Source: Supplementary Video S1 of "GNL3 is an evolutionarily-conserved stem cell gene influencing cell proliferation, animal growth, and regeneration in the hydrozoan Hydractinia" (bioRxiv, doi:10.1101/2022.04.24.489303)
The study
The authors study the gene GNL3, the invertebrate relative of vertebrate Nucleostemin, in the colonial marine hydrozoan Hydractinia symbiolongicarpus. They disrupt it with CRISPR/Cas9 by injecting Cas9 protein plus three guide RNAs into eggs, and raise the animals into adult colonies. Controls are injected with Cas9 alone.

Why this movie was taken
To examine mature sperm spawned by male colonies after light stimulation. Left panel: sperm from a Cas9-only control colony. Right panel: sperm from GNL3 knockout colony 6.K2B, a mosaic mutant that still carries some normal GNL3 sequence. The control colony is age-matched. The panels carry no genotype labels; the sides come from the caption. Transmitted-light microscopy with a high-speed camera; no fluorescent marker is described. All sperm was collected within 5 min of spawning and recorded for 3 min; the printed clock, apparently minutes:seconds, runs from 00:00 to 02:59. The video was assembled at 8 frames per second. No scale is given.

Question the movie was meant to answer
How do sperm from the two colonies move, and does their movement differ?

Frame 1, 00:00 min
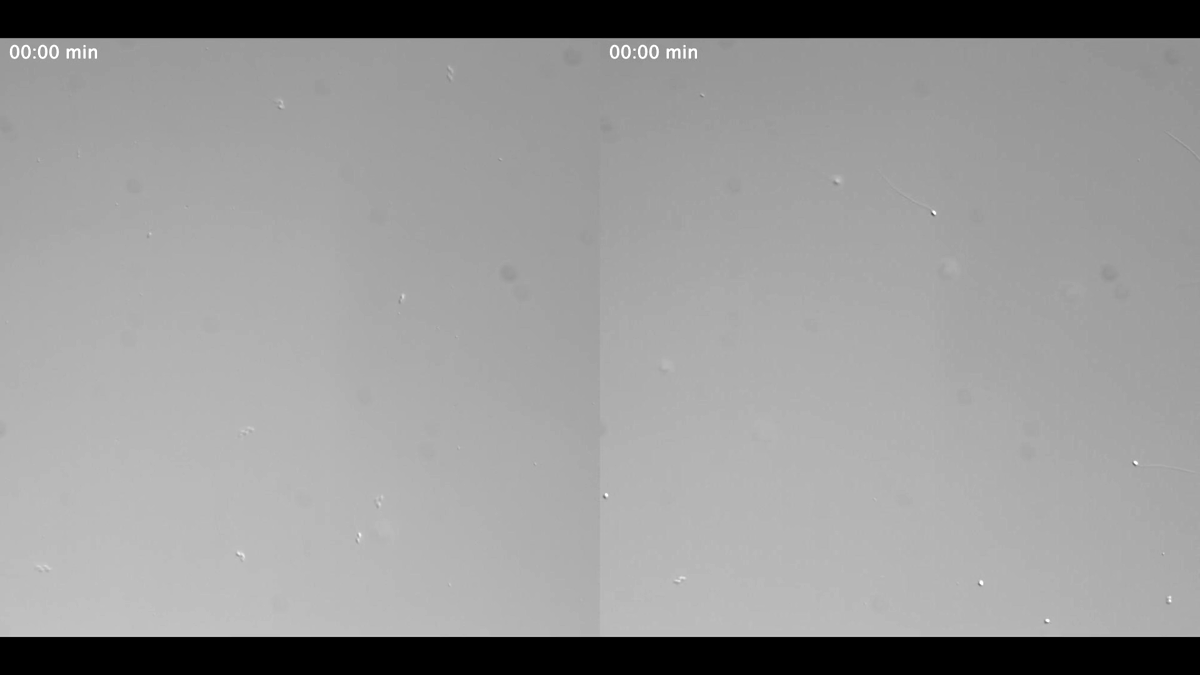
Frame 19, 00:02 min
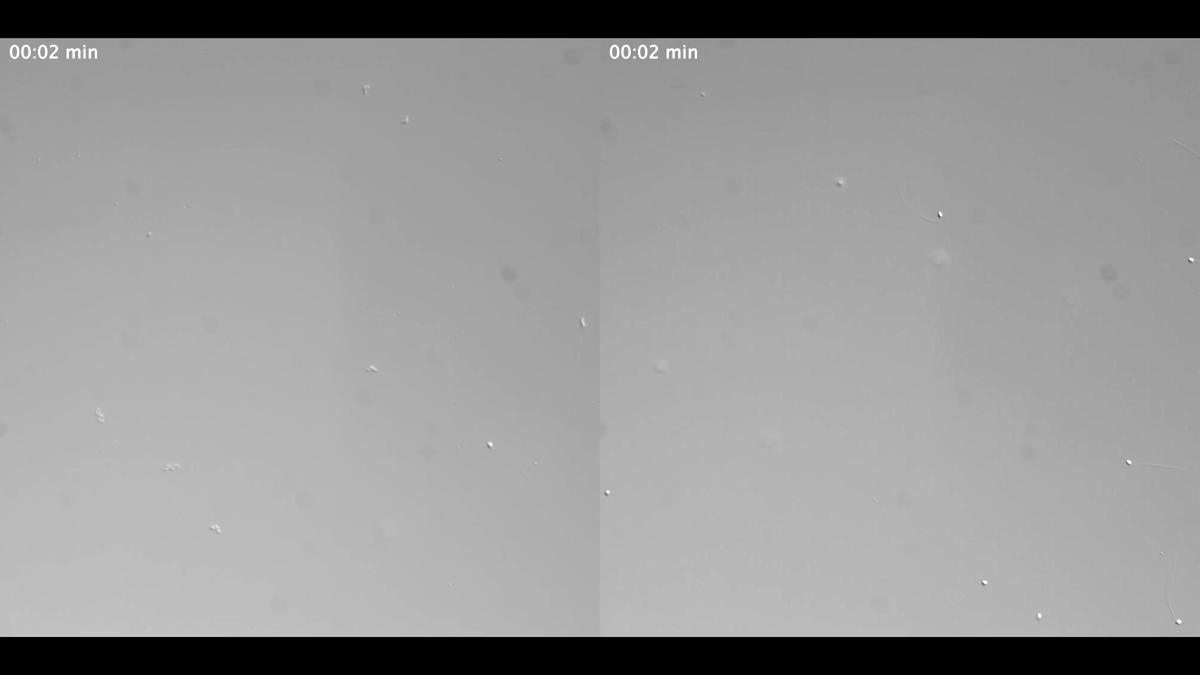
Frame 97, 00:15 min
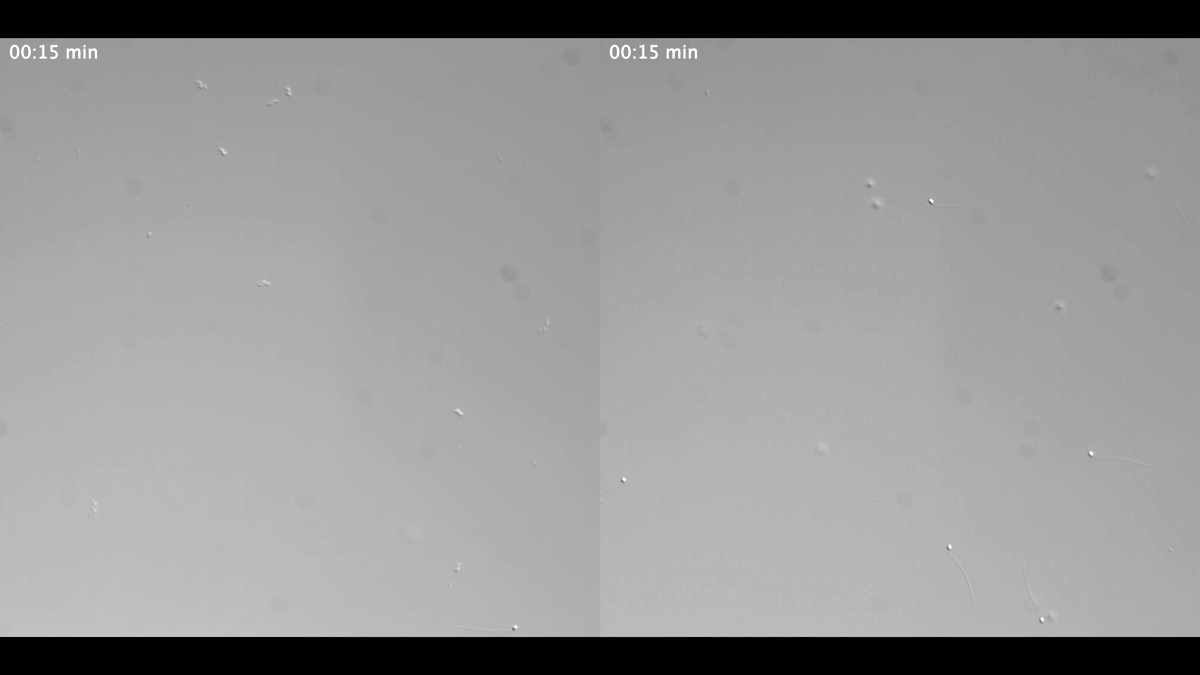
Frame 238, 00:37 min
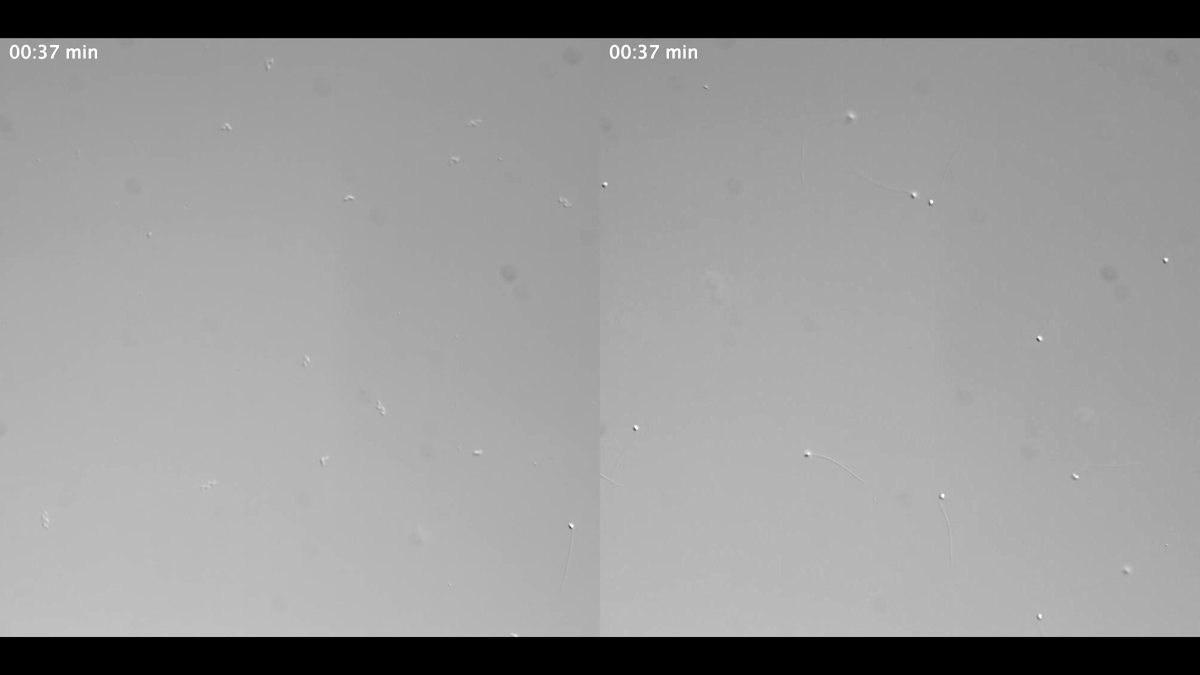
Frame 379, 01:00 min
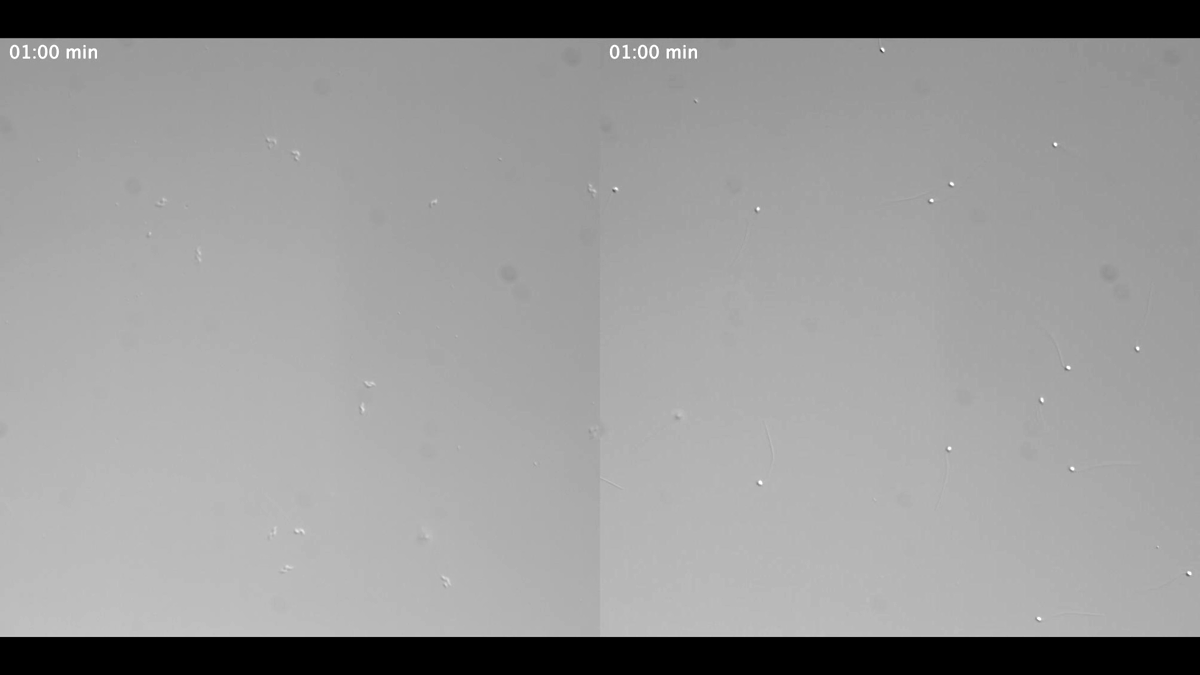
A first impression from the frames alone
The flagellum slides round a turn along the head's own track, like a train on rails. Seen: this sperm creeps up-left with its tail straight behind, then its head swings back. In frame 226 the tail still lies along the old approach path and bends sharply near where the head had been. By frame 258 it has been drawn through the bend onto the new heading. No large travelling wave shows in the sampled frames, and other creepers (for example the central sperm, about frames 483-708) hold nearly one gentle arc while moving. Known: a passive tail towed freely at low Reynolds number tends to cut corners, whereas tangential thrust along its length favours following the track. Inference: creeping may come from a very low-amplitude wave all along the axoneme, or from the flagellum gliding on the glass, rather than from a slow normal beat. The defect would then be in bend amplitude rather than on/off activity. This goes beyond the notes, which call it only a weak beat.

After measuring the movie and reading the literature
Slow sperm turn with a hooked, side-slipping tail
In four of four traced turns, slow-moving Hydractinia sperm formed a hook near the head that straightened over a few seconds, and the tail swung sideways instead of running along the head's path like a train on rails.

Three questions could not be tested in this movie: what drives the creep, whether the hook is active or elastic, and whether either depends on GNL3. What can be tested is whether the tail follows the head's path round the turn. It does at first, and then it does not.

The turn is real. One knockout sperm creeps with a nearly straight tail, its head swings back, a hook forms behind it, and about 5.5 s later the tail is straight on a new heading. Tail detection without hand seeding puts no tail pixels more than 8 px from the track in 7 of 7 creep pictures and at most 3% in 4 of 4 early-turn pictures. The share then rises to 13-43% at f225-233 and 84% at f241. Hand-seeded traces agree. This meets the reader's own refutation test, though the largest seeded value, 23 px at f237, was not confirmed.

Three more turns, in two other knockout cells, slip 12-25 px by seeded traces. One of these starts from a picture already mid-turn, so it is weaker. The count is 4 of 4 traced turns in 3 cells; no control turn could be traced. In all four the head moved faster during the turn than around it.

The movie has one distinct picture per half second, so seeing no travelling wave between frames means nothing. Blur within a picture is more useful. Fast sperm in both panels leave zigzags of two or three head swings, while creeping tails stay about 2 px wide, measured in one knockout and one control cell. If the zigzag is the beat, those creepers are not making a full-sized fast beat. This supports the reader's low-amplitude idea independently, but a tiny wave, occasional bends and gliding all remain possible.

The creeping state is not confined to the knockout: control sperm with sharp straight tails creep or pause too. Zigzag-like objects were 236 of 398 in the control and 81 of 612 in the knockout, crude counts that re-count cells. This suggests a different mix of states, from one colony per side.

The source paper reports slow movement only, and the figures viewed do not plot sperm. Squid sperm make a similar hook-then-propagate turn in milliseconds. I read this event as an ordinary large bend, slow and slipping sideways. High-speed imaging away from glass would settle the creep.

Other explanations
RAIL-LIKE SLIDING (tangential thrust or gliding on glass). For: f213-221 has only 0-3% of tail pixels over 8 px off; upper cell f497-503 max 2.8-4.6 px. Against: later slip in 4 of 4 turns; the first cell's head loses focus, suggesting it leaves the plane; tails of held heads fan sideways. For the whole turn 0.07; for its first 2 s it is not excluded.
PASSIVE TAIL drawn round a turn and cutting the corner. For: tail ends inside the head's loop; an elastic tail following an active neck bend is not excluded. Against: in the first cell the tail also swings below the old approach path, and the central cell's tip swings sideways at f621-625. 0.22.
ALIASED FULL-SIZED FAST BEAT during creep. For: 2 pictures/s cannot resolve beating. Against: sharp tails (2 cells) where fast sperm blur. 0.06.
DRIFT, CODEC OR DUPLICATES: repeats are removed; neighbours do not share the motion. 0.05.
The creep mechanism (tiny wave, occasional bends, gliding) stays open under all of these.

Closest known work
Nearest: PMC5636881 (opened). Squid sperm make sharp turns by a "bent-cane" hook at the neck with the beat arrested, then asymmetric bend propagation. Same: hook near the head, head swings first, bend then runs down the tail. Differs: hook about 40 ms, filmed at 400 fps, in a pH gradient. Left as new: a seconds-long version in a hydrozoan, in creeping cells, cause unknown.
PMC10061002 (opened, passages): bends start at the base and travel to the tip in reactivated ascidian sperm. Differs: demembranated, caged ATP.
PMC9449814 (opened): published source paper; slow sperm only.
PMC4354980 (abstract only): transient attachments alter mouse sperm paths.
Searches for gliding or track-following sperm gave no close match; they cover open titles and abstracts only.

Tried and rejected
First unseeded test detected no tail at all, even in creep where it is plain, so it counted for nothing; the ridge version finds it in 7 of 7 creep pictures. It does not confirm f237, 243 or 247, and at the looser threshold f237 shows a short piece lying ON the track (max share off 0; 5 of 36 empty pictures gave false ridges there). The f241 seeded maximum (35 px) is not relied on. The upper cell's reference tail (f493) is already mid-turn, so its slip (max 12 px) is weaker evidence. Automatic curvature was spiky (k=-15 at f213). The f217 tail width (3.0 px) is contaminated by the head. First control linking found nothing although creepers were visible; a looser one gave 3 tracks, not a census. My earlier statement that creep on gentle arcs follows the track was not measured in controls and is withdrawn. Counts of slow objects and zigzags re-count the same cells and are descriptive. A saturated view was redone.

